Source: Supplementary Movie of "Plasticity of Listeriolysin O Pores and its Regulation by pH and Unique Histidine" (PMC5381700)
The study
Listeriolysin O (LLO) is a pore-forming toxin of the bacterium Listeria monocytogenes. The authors study how purified LLO and point mutants assemble on cholesterol-rich artificial membranes at acidic and neutral pH, using electrical recordings and atomic force microscopy (AFM).

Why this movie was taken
It follows wild-type LLO on a supported lipid bilayer (POPC:cholesterol 1:1 on mica) at pH 5.5, and accompanies a still time course. There are no cells and no fluorescence: it is a surface relief measured by AFM, and colour follows height. In the paper's scale yellow is a lower protein height than the tallest parts, and green is used for lipid membrane; purple-blue appears to be the surrounding bilayer surface (not stated). By analogy with a related toxin, protein about 7 nm above the bilayer is taken as inserted and about 11 nm as not yet inserted. Three panels appear to show the same surface: enlarged tilted view (top), smaller tilted view (lower left), side view (lower right). Time-lapse scans were about 5 min apart; smooth changes between scans may be interpolated. No clock or scale bar is visible in the first and last frames.

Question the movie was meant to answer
How do the shape and height of an individual LLO assembly, and of the membrane at that site, change over time, if at all?

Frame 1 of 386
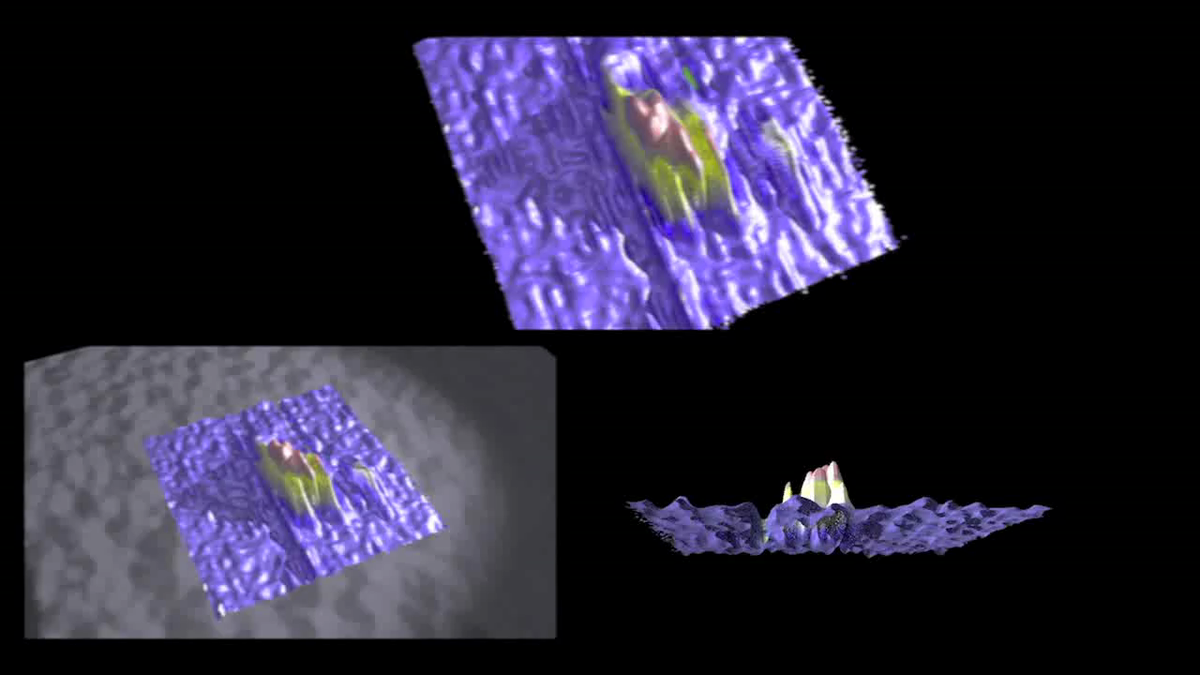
Listeriolysin O (LLO) has already assembled on the bilayer: a compact cluster stands well above the surrounding lipid. The membrane is half cholesterol, the lipid that LLO needs for binding, and the pH of 5.5 resembles the acidified phagosome from which *Listeria* uses this toxin to escape.

In related cholesterol-dependent cytolysins, monomers bind upright through their tip domain and join side by side into arcs or rings. Each subunit then sinks toward the membrane as its helical bundles unfold into β-hairpins that span the lipid, so height above the bilayer (about 11 nm before insertion, about 7 nm after) reports the step reached.

Here the assembly is uneven. A tall crest with several peaks adjoins lower protein, with a narrow cleft between them, and the side view confirms the unequal heights. Subunits at different stages of insertion could coexist, but stacked protein would look similar, and without a height scale I cannot assign either state. No closed ring or open pore is resolved. A shallow groove beside the cluster may be disturbed lipid, though it runs along the same direction as streaks that scanning could produce. A smaller, lower ridge nearby is possibly a second deposit.

The test is whether this assembly sinks, spreads or alters the lipid beneath it.

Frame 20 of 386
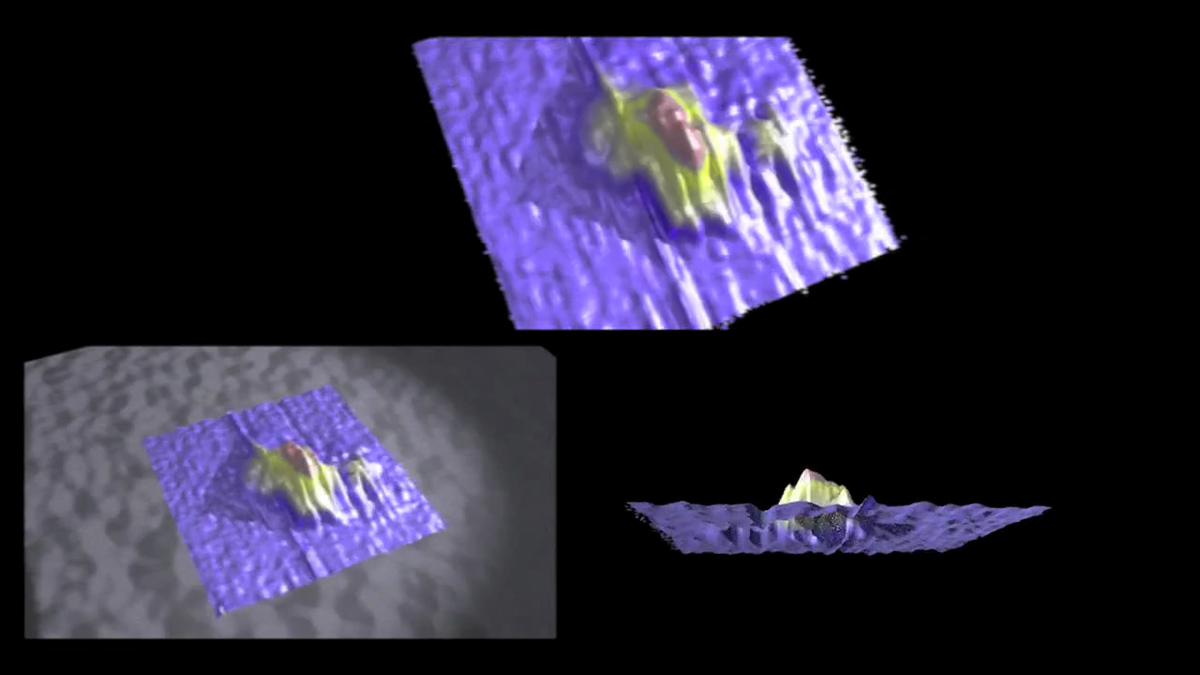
The LLO assembly has rearranged into a broader, lower mound, as expected if some subunits are sinking toward the membrane or more toxin is joining the edge. It holds its shape through most of the interval, then changes abruptly, so this is probably the step to the next scan, about 5 min later, and its true speed is unknown. Protein at the lower height now fills the cleft and extends as a new lobe on the side where the groove lay, covering about half as much area again. The tall crest becomes a single ridge that covers about the same area as before, and in side view its separate peaks merge and the summit drops slightly.

Insertion would lower the crest, but it would not by itself widen the footprint; recruitment or sideways movement of oligomers could. A crest that flattens without losing tall area is weak evidence for insertion. The whole bilayer also looks smoother, so changed scanning may contribute to the height loss. The groove's partial disappearance weakens my suggestion of lasting lipid damage. No open pore is resolved.

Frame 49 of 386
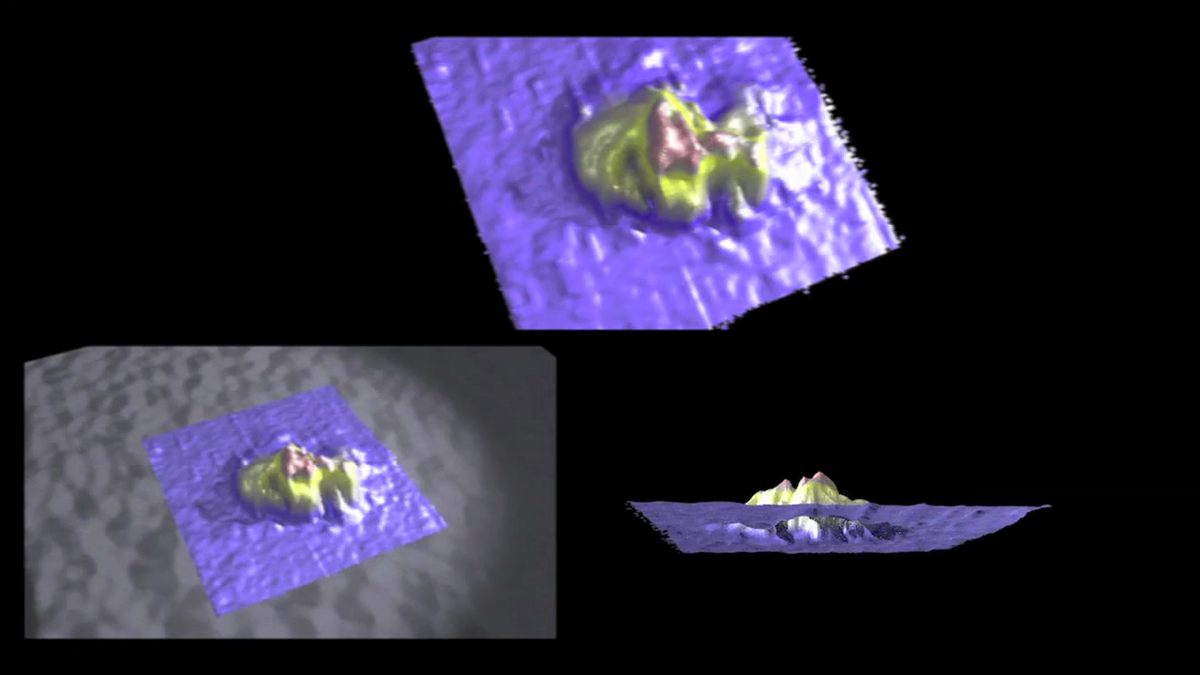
The LLO assembly now looks more joined up: the side lobe, the main body and the neighbouring ridge form one continuous mound. The surface first holds still with a clear cleft between lobe and body, then changes abruptly, again consistent with a new scan. The cleft largely fills with protein at the lower height, and the neighbouring ridge, previously a separate deposit, becomes linked to the body by a bridge with a small tall peak.

Sideways movement and merging of oligomers, or fresh toxin binding between them, could both produce this. Subunits inserting in place would lower the protein but would not join separate deposits. The main crest does drop and the side view broadens, so some insertion remains possible, but tall protein persists.

I must correct my last note: the filled cleft and lowered summit were probably a blend between scans, because the settled surface had an open cleft and a taller crest. The straight groove and lines largely vanish with the new scan, favouring a scanning artefact over lipid damage.

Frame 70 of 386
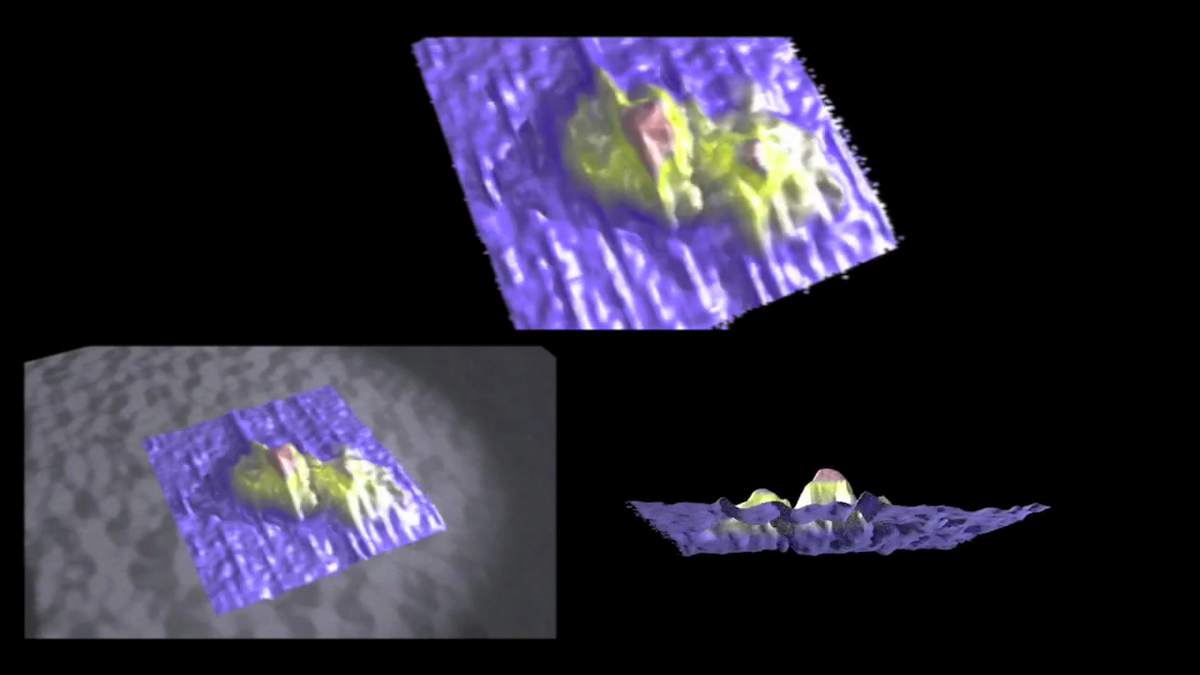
The LLO assembly keeps a tall core while protein at the lower height spreads around the neighbouring ridge. After a long stable stretch, in which only a small tall spot grew at that ridge's outer edge, the surface changes abruptly, probably into the next scan or a blend with it. The ridge broadens into a wide, uneven patch with one small peak, still joined to the main body by low protein, while the tall bridge and the remaining cleft in the body disappear.

The crest narrows but keeps its height in side view, while the second peak drops. That could be local insertion, with some subunits sinking and others still upright, but the wider patch also needs new toxin or sideways movement of oligomers. The assembly is not sinking as a whole.

The bilayer becomes strongly ridged in one direction, and the patch's edge is drawn out the same way. Scanning instability is the likely cause, so I would not read this as membrane damage or trust the patch's exact outline. No pore is resolved.

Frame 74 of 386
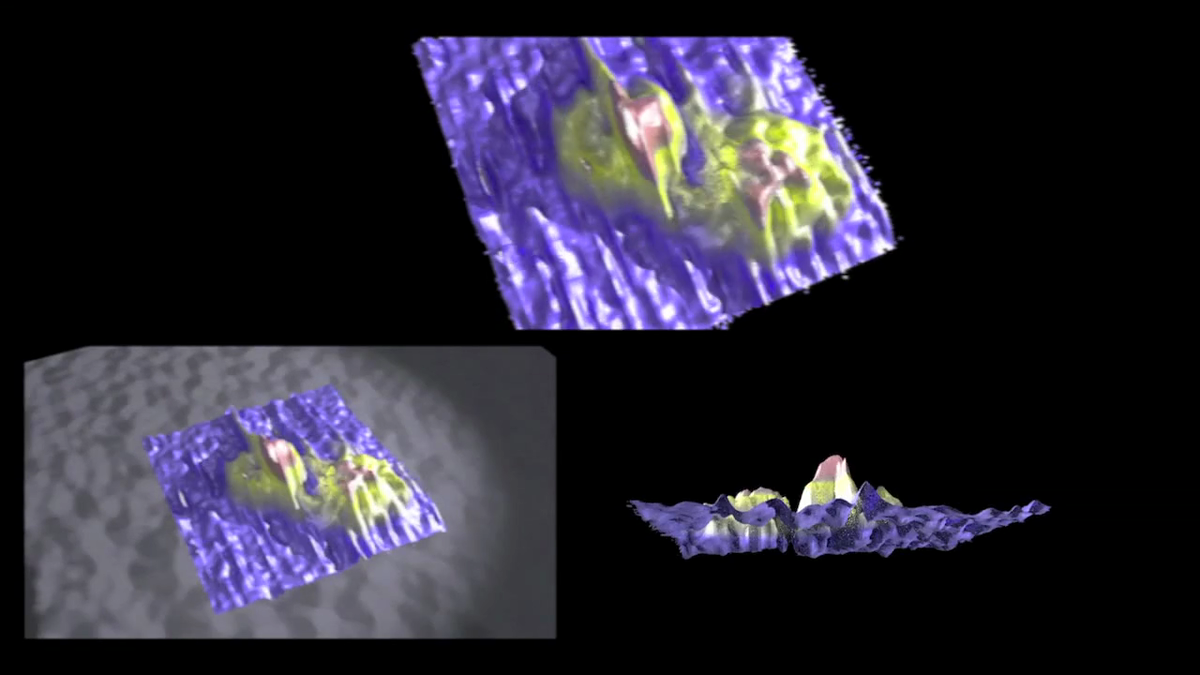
The LLO assembly is separating into two taller centres, with low protein remaining between and around them. The main crest rises and sharpens, while the small peak on the neighbouring patch grows into a branched group of tall spots. Insertion should lower subunits, and in related toxins it is effectively irreversible, so newly bound upright toxin, stacking or crowding of mobile oligomers explains this growth better.

Between the crest and the patch, a narrow gap opens down to about the level of the surrounding bilayer. Protein may have shifted away and exposed lipid. It could also be a membrane opening, but nothing shows it reaching below the bilayer, and it lies along the scan streaks beside a steep crest, where the AFM tip can undershoot.

The change builds smoothly, consistent with interpolation towards one scan, so its speed is not informative. My last note's filled cleft and lowered second peak were therefore probably a blend, and its suggestion of local insertion is weakened.

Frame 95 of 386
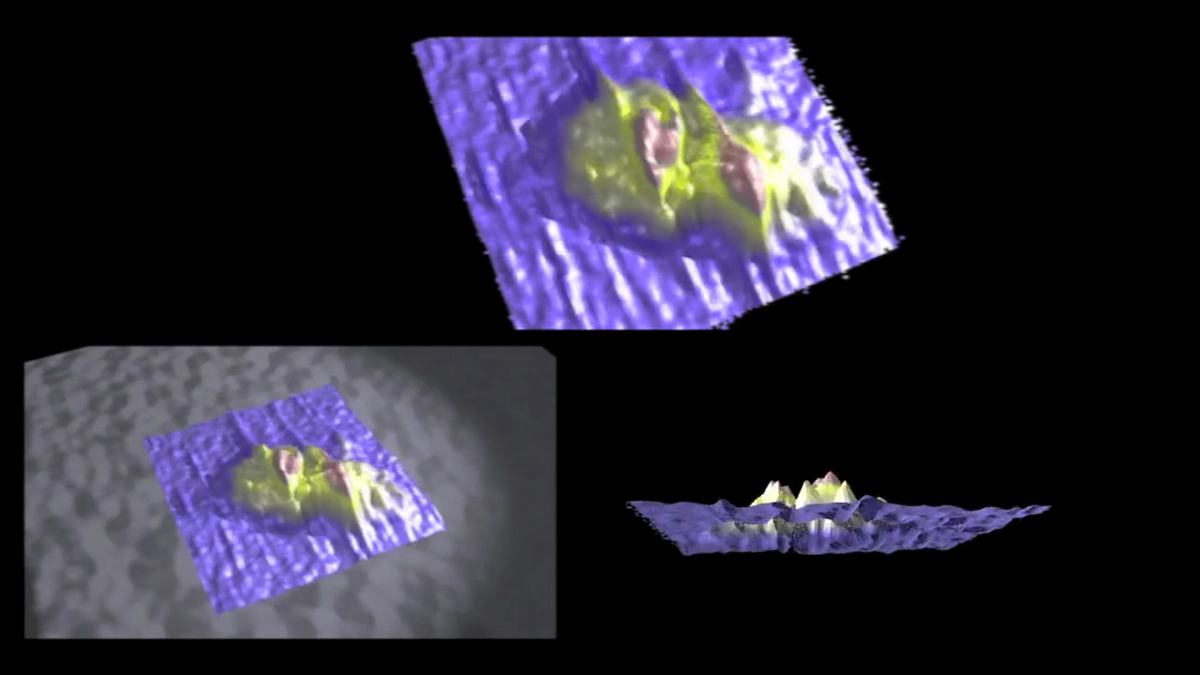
The LLO assembly loses much of its crest height and its two tall centres become more alike, the direction expected if some upright subunits sink into the membrane. The surface holds still for most of the interval, then the crest drops steeply in side view while tall protein persists on both centres. Lower protein fills the gap between them, which argues against a stable membrane opening there.

Insertion alone would not fill the gap. Meanwhile, the branched tall group becomes one elongated ridge nearer the main body, and low protein thins on the patch's outer side. Sideways movement of oligomers toward the body, or loss at one edge with binding at another, could explain this.

As before, the abrupt change may be a blend between scans, which by itself lowers misaligned peaks and fills gaps, so I would not yet count this as insertion. The bilayer also becomes smoother, and a faint dark rim borders the cluster; it could be depressed lipid or scan undershoot. No pore is resolved.

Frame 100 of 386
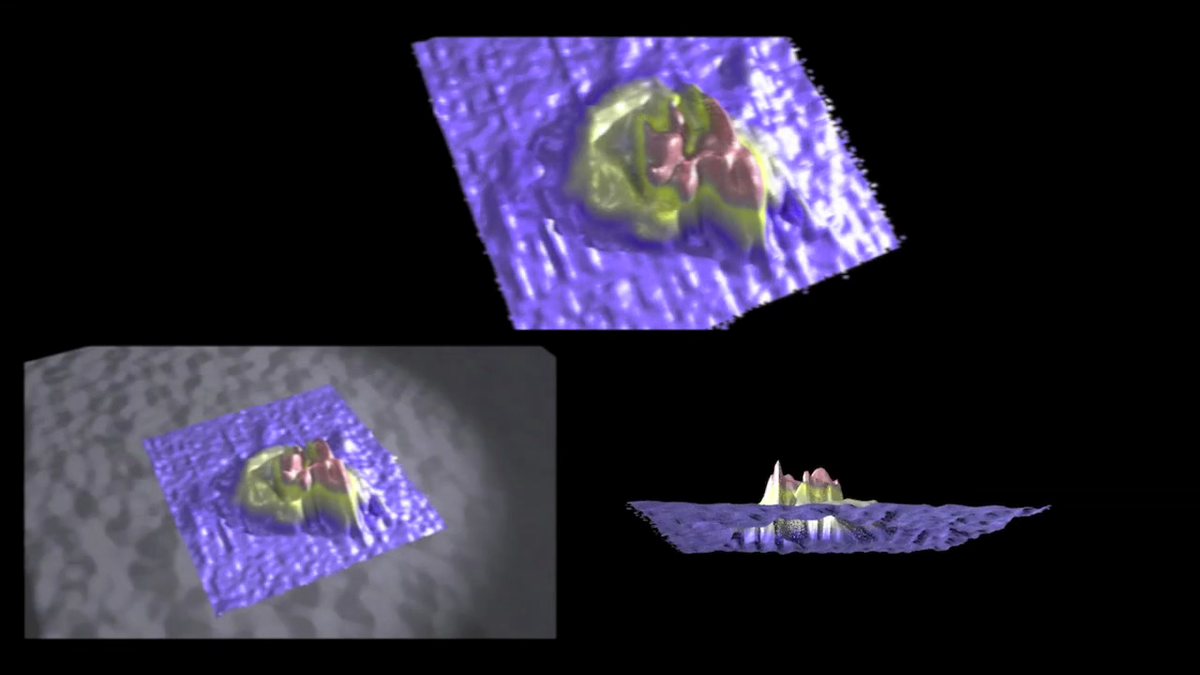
The LLO assembly is drawing together: its two tall centres become joined by a tall bridge, while low protein beyond the outer ridge largely disappears. The bridge starts as a small knob in the gap and widens until it meets both centres, and the tall area roughly doubles; then the surface nearly stops changing, so this is probably a completed scan. Inward movement of oligomers fits both the bridge and the lost margin, though new toxin binding in the gap plus detachment at the edge would look the same. If the low outer protein had already inserted, it should not rise again, so it either was not inserted or did not supply the bridge.

In side view a sharp peak rises, but it stands on the outer ridge; the main crest recovers only a little of the height it lost. Most of my last note's crest loss therefore survives into a settled surface. Sinking of some crest subunits remains possible, but the outer ridge and bridge gain height at the same time, so protein shifting from the crest, or stacked protein leaving it, fits at least as well.

A small, darker hollow now lies beside the outer ridge, near where protein was lost. It could be thinned or disturbed lipid, but tip undershoot beside a steep edge is equally plausible; I would not call it a pore unless it persists.

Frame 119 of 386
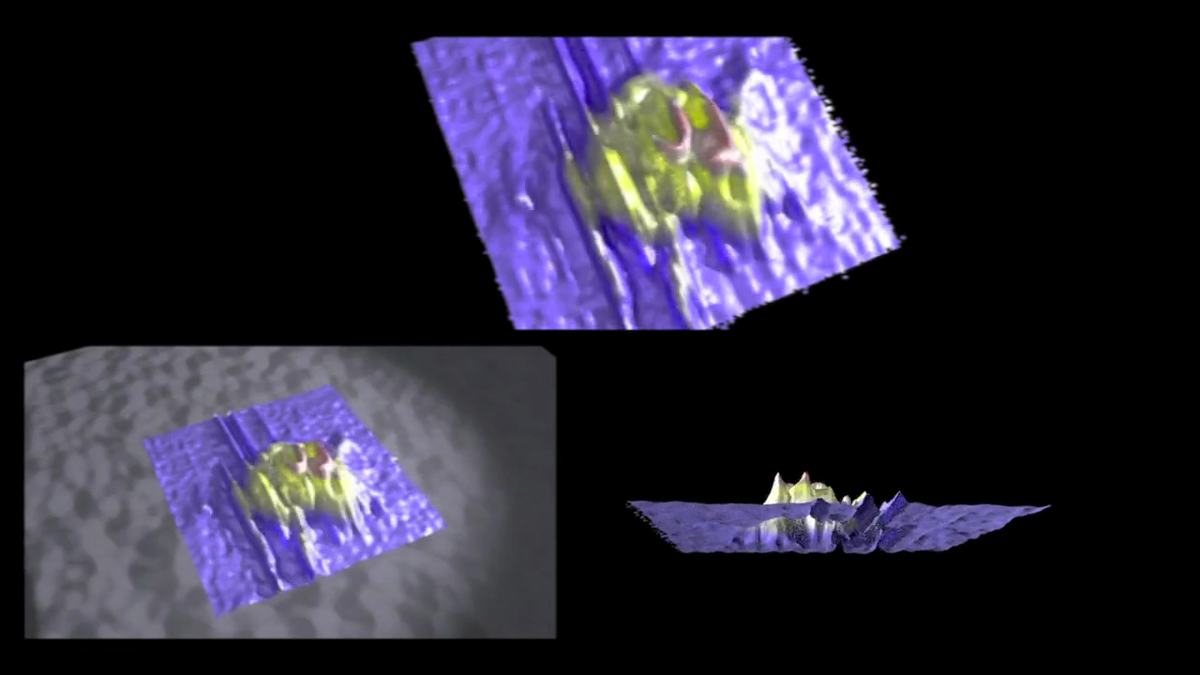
The LLO assembly loses much of its tallest protein, but I cannot yet tell whether subunits have inserted. Its shape holds for most of the interval, supporting my reading of the joined centres as a completed scan, and then changes abruptly. The tall bridge and outer ridge shrink to two narrow strips, with protein at the lower height where they stood. In side view the main peak drops too. Upright subunits sinking in place would give this pattern, as would loss of stacked protein or a blend between misaligned scans.

The membrane develops deep, straight furrows and ridges at the same moment. They run parallel to the earlier streaks, cut through the low protein and continue into bilayer on both sides of the assembly, so unstable tip tracking is the best explanation; the tip may also have dragged loosely held protein. LLO-driven lipid damage would more likely follow the oligomers' edges.

The hollow beside the outer ridge remains only as a fainter dark patch, so it is still no evidence for a pore.

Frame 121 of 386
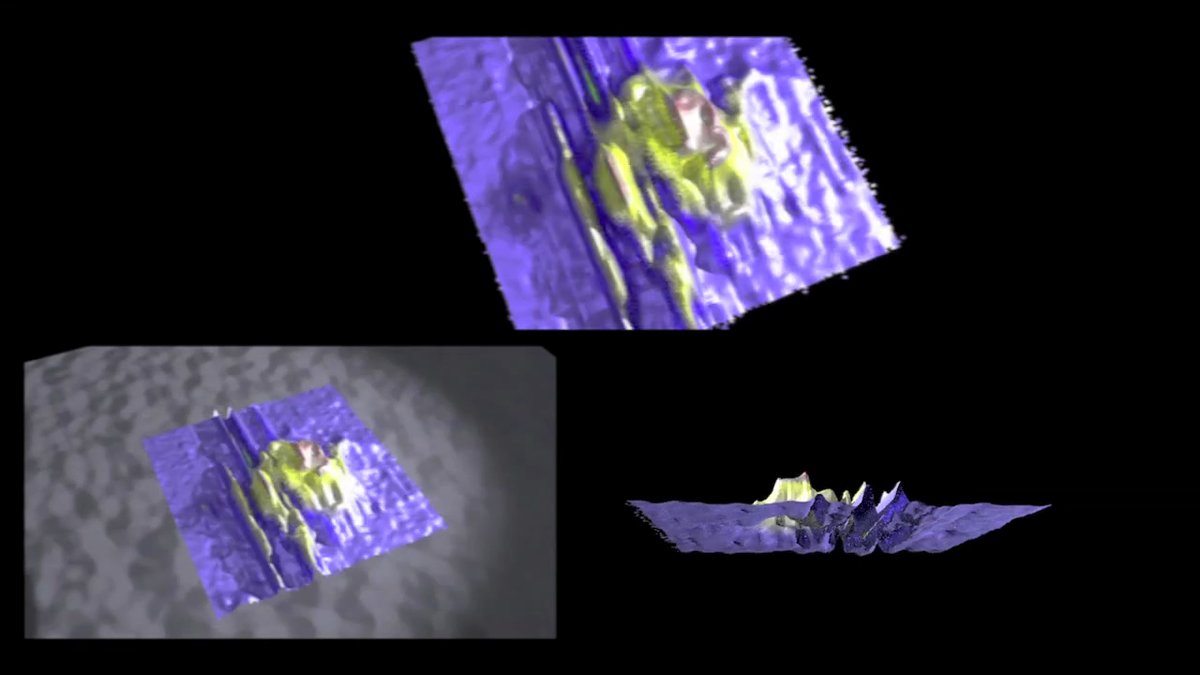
The LLO assembly does not regain its lost height: its tall protein draws into one compact core while the lower protein beside it splits into streaks. The two narrow tall strips converge into one block. In side view the peak over the earlier outer ridge disappears, leaving a broad shoulder with a single peak no higher than before. A tall line begins to appear along a separate ridge on the opposite, lobe side. My last note's loss of tall protein is therefore not reversed, but the surface is still changing, so a blend of misaligned scans may exaggerate it. Sinking of some subunits and loss of stacked protein both remain possible.

A furrow now separates the lobe-side ridge from the main body, where low protein had filled the space. Oligomers may have moved apart or been displaced by the tip. However, the furrows and ridges deepen together, and some ridges reach protein height well beyond the assembly, so unstable tip tracking is still the best explanation; these strips are not convincing LLO, nor the furrows pores.

Farther out, the bilayer darkens around a small raised speck. This could be a small protein deposit on disturbed lipid, but a scan offset is also possible.

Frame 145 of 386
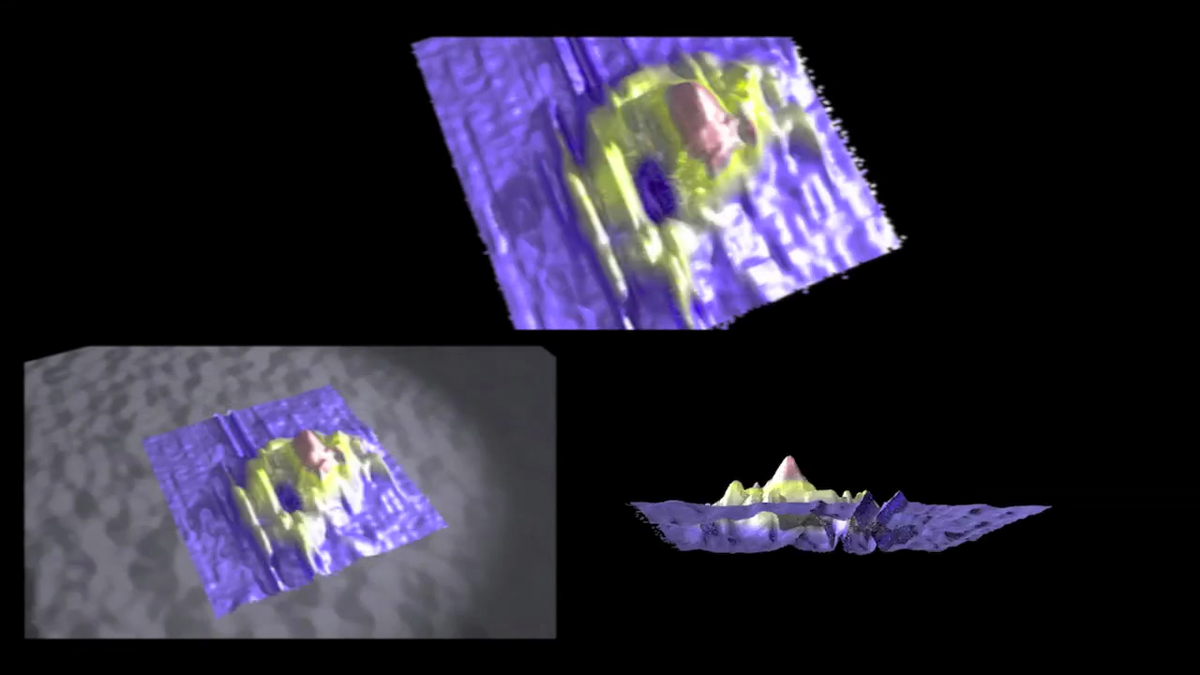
The LLO assembly now surrounds a hollow with protein, the first feature here that resembles a ring around a possible opening. The surface stays almost unchanged for most of the interval, with a furrow between the lobe-side ridge and the main body, then changes abruptly. Low protein closes both ends of that furrow and leaves the enclosed hollow, dark like the bilayer furrows. Oligomers joining or moving sideways could enclose bare lipid, and a pore is possible, but one deep part of the old furrow blended with a new scan would look the same. It needs to persist.

The crest meanwhile rises to a sharp peak in side view, so the assembly is not sinking as a whole. The tall line on the lobe-side ridge drops to the lower height, which could be local insertion, but the neighbouring furrows and ridges shrink with it, so recovering tip tracking is a likelier cause.

Farther out, the raised speck disappears and its dark surround fades, weakening the case for a lasting deposit.

